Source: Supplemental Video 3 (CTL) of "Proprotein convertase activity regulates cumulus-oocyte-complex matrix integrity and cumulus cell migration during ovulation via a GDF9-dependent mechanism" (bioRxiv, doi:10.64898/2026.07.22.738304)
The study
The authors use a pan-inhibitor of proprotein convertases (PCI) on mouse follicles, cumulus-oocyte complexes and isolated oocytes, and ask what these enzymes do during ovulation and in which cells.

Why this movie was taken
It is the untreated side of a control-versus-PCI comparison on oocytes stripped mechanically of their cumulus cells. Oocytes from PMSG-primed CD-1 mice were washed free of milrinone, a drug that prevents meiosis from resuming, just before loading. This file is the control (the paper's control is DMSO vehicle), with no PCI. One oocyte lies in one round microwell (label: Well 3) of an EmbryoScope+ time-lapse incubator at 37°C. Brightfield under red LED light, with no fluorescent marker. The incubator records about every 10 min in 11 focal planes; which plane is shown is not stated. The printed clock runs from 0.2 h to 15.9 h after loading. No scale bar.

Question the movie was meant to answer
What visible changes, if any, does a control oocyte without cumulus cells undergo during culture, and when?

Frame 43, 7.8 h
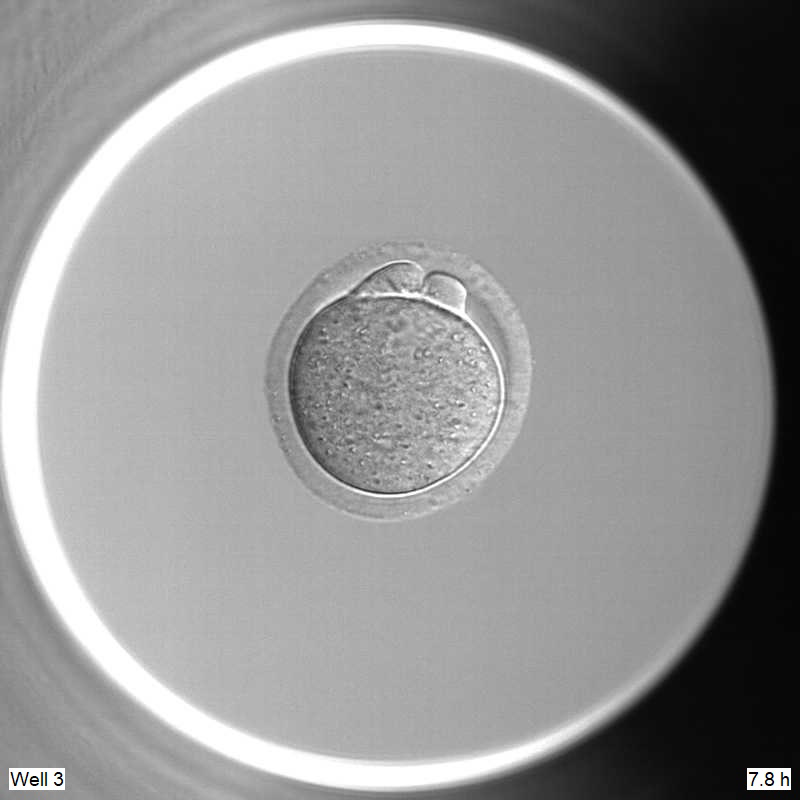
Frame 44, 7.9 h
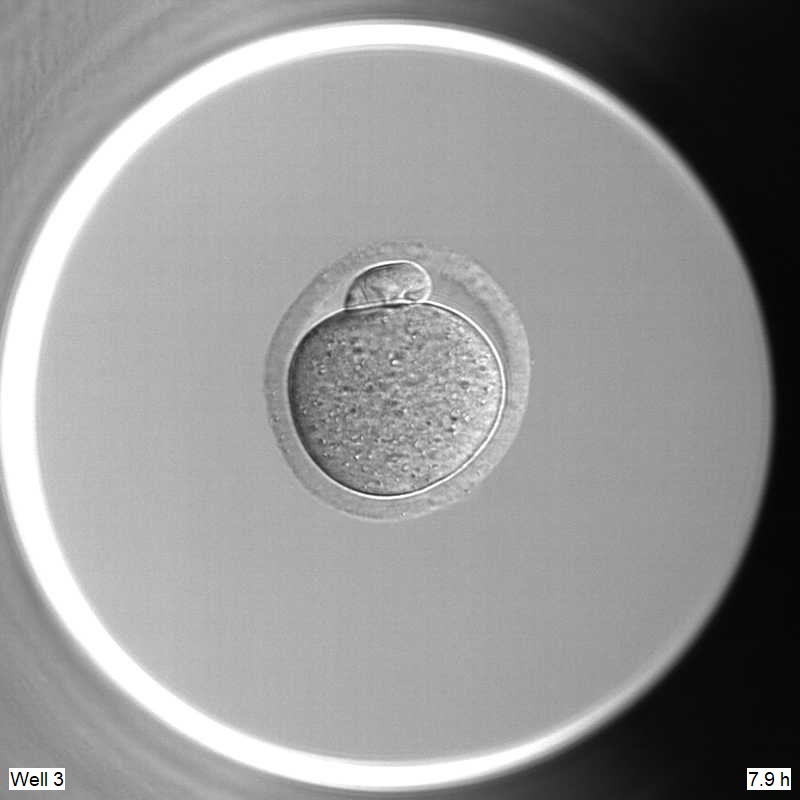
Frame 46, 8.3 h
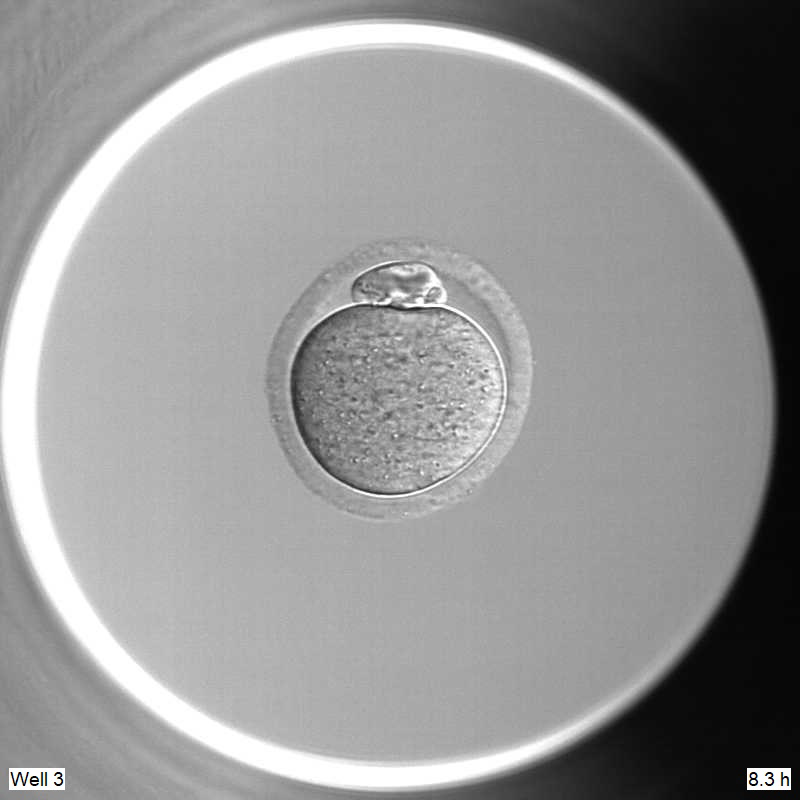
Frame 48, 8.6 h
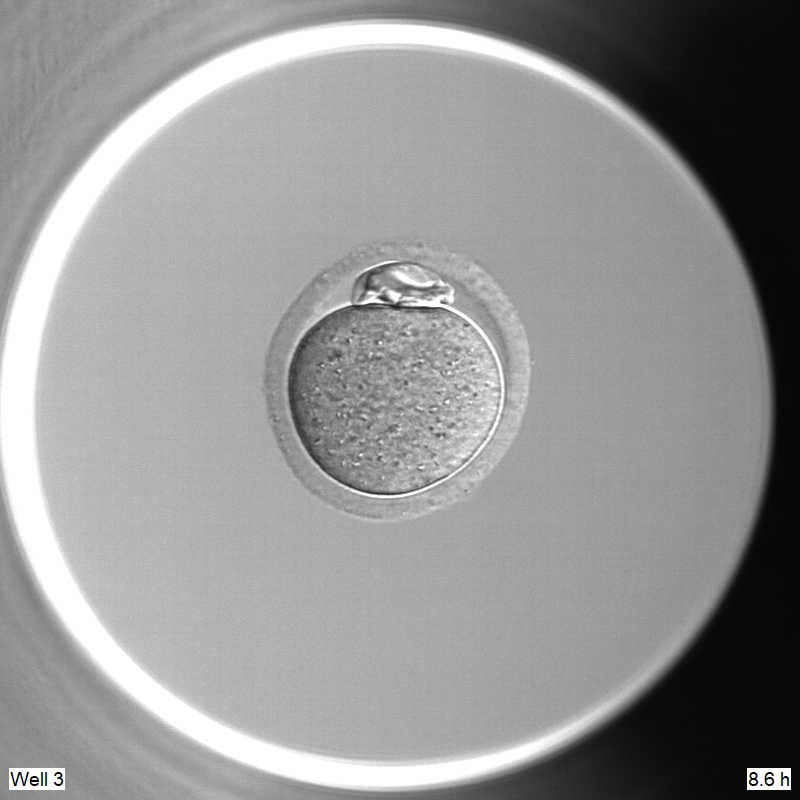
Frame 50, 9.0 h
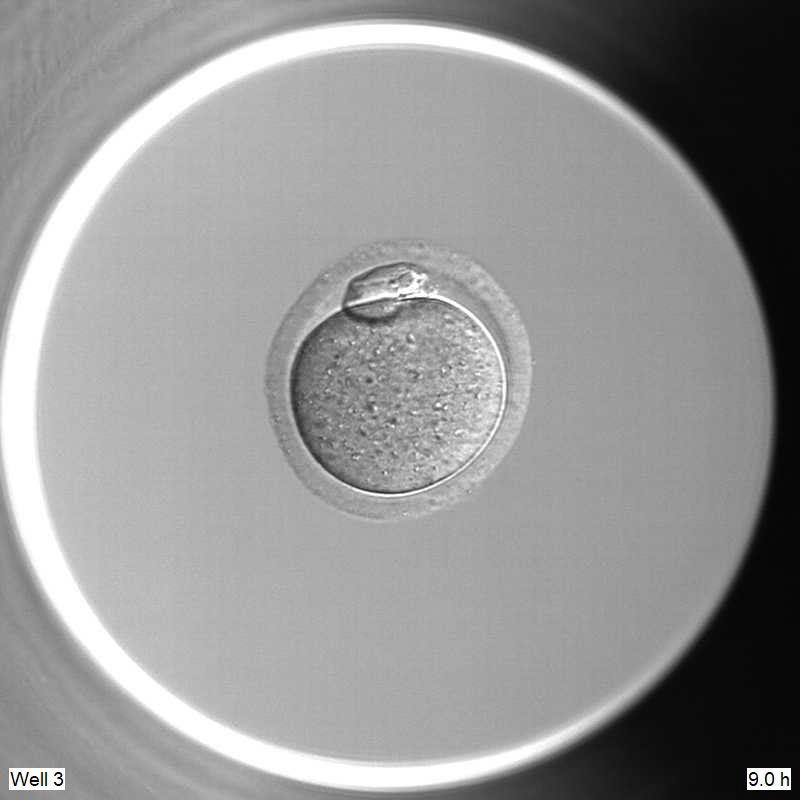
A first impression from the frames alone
Two cortical lobes at extrusion become one polar body within about 10 minutes. Seen: a smooth outline at 7.4–7.6 h, two separate granule-poor lobes at 7.8 h, then one compact oval polar body at 7.9 h at the place of one lobe, while the surface under the other is smooth. Known: in meiosis II two protrusions can form over the two chromosome sets and one is resorbed. Inference: meiosis I may pass through a similar brief two-protrusion state if the anaphase spindle lies tilted or parallel to the cortex, though a cortical bleb or lobes merging would look the same. According to the notes, the companion PCI oocyte also first showed two lobes.

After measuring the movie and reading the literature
Two bulges briefly precede one first polar body
In 2 of 2 mouse egg cells whose first polar body could be watched forming, two neighbouring bulges came first and a single polar body was there 10 to 20 minutes later; whether one bulge is lost or the two fuse, and where the chromosomes lie, is untested.

What cannot be tested comes first. The proposed mechanism, a meiosis II-like pair of protrusions over the two chromosome sets, needs DNA, spindle and membrane imaging every 30-60 s in 3D. These are brightfield movies in one plane at about 10 min. The one meiosis II movie opened starts too late to serve as positive control, and tests of oocyte rotation gave conflicting sizes and, for one step, directions.

What is seen is firm. The control oocyte is smooth to 7.6 h, has two bulges at 7.8 h and one oval body at 7.9 h. Zona and well barely move, and image change at the site more than doubles while background stays flat. The inhibitor-treated oocyte shows two lobes joined by a striated bridge at 7.5 and 7.7 h and one body at 7.8 h. So two lobes precede one polar body in 2 of 2 extrusions that could be watched.

Whether one lobe is lost is less clear. In the treated oocyte the left site is bare when the single body stands on the right, which suggests loss (1 of 2). In the control it is undecided: the lobe areas, 1,572 and 1,117 px2, add up to the body's 2,684; the body is wider than the left lobe and creased at its right foot; and any counter-clockwise turn would move the pair toward the body's position, favouring merging. In the treated oocyte, too, the f44 lobe areas sum to about the body's area. Only the vanishing control lobe is clearly granule-poor, and a line underlies both control lobes, which may be a finished furrow or just the rim.

I put a tilted spindle with two bulges, one subsiding, at about 40%, and a folded cap or merging lobes at about 38%; a retracting bleb is next. The choice is inference.

The source paper times extrusion only at completed cytokinesis, and Supplemental Figure 3, its figure of this experiment, shows single wrinkled bodies. The event is therefore in its movies but not in the text or plots I read.

Two protrusions with one collapsing are established for meiosis II. For meiosis I, the nearest paper I opened reports tilted anaphase spindles, early one-sided furrowing and one-pole protrusion in untreated oocytes, and cites an earlier parallel-spindle proposal. What remains is a shape: two bulges before the first polar body, in two oocytes, cause unknown. The laboratory's 11 stored planes for 24-39 oocytes per group could give the frequency.

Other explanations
1) One extruding cap with a deep fold, or two lobes that merge (inferred, ~38%). For: control areas 1,572+1,117 against 2,684; crease at the body's foot; strong wrinkling afterwards in both oocytes; the counter-clockwise rotation estimates. Against: PCI shows a separate left lobe in two frames and then bare surface there. PCI areas do not exclude it: left 2,393 + right 3,195 (f43) or 2,392 + 1,809 (f44), the latter summing to 4,201, nearly the body's 4,210.
2) Polar body plus a retracting cortical bleb (~15%). For: control right lobe is clear and steep. Against: side by side in 2 of 2, bridged in PCI, no bleb seen elsewhere on the rim in the frames viewed.
3) Viewing effect, oocyte rolling or refocus (~6%). For: rotation unresolved, unknown focal plane. Against: zona and well nearly still; two different viewing directions.
4) Splice, drift or display artefact (<1%): clocks, registration and steady background speak against it.

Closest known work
Nearest: PMC6168559 (Wei 2018, opened). Same: mouse meiosis I, untreated denuded oocytes, tilted spindles that furrow the near cortex early (n=11) and in 13 cases anchor one pole, protrude and divide asymmetrically; it cites Elbaz 2010 (not opened) for protrusion with a parallel spindle that then rotates. Differs: the passages read describe no pair of bulges of which one is lost. 
PMC8448345 (Dehapiot 2021, opened in passages): meiosis II, two protrusions over two DNA clusters, one collapses; same sequence of shapes, other division. 
PMC3690527 (Dehapiot 2013, opened in passages): two Cdc42 protrusions then one in MII; one cap in MI. 
PMC3179692 (Wang 2011, opened): MII cap protrusion with one-sided furrow and spindle rotation. 
PMC7341875 (Wei 2020, opened in passages): protrusion pathway in >90% of MI controls. 
Left as new: a two-bulge shape before first polar body formation in 2 of 2 oocytes, without its cause. Elbaz 2010 and Wei's movies were not seen and may already show it.

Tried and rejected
Splice, drift and focus-step artefacts: not supported. Rotation: estimates share a direction for f43-44 but differ in size (10 against 2-3 degrees) and conflict in direction for f42-43, one fit at its search limit; not relied on. Automatic rim diameters locked onto lobes and search limits: discarded. Base line as proof of a finished furrow: rejected, a sphere's rim looks the same. Area sum as proof of merging: rejected, 2D, hand-drawn, one plane. IVF 2c as MII positive control: starts too late. COC movies: surface hidden. A PCI effect: no basis, one oocyte each and both show two lobes.

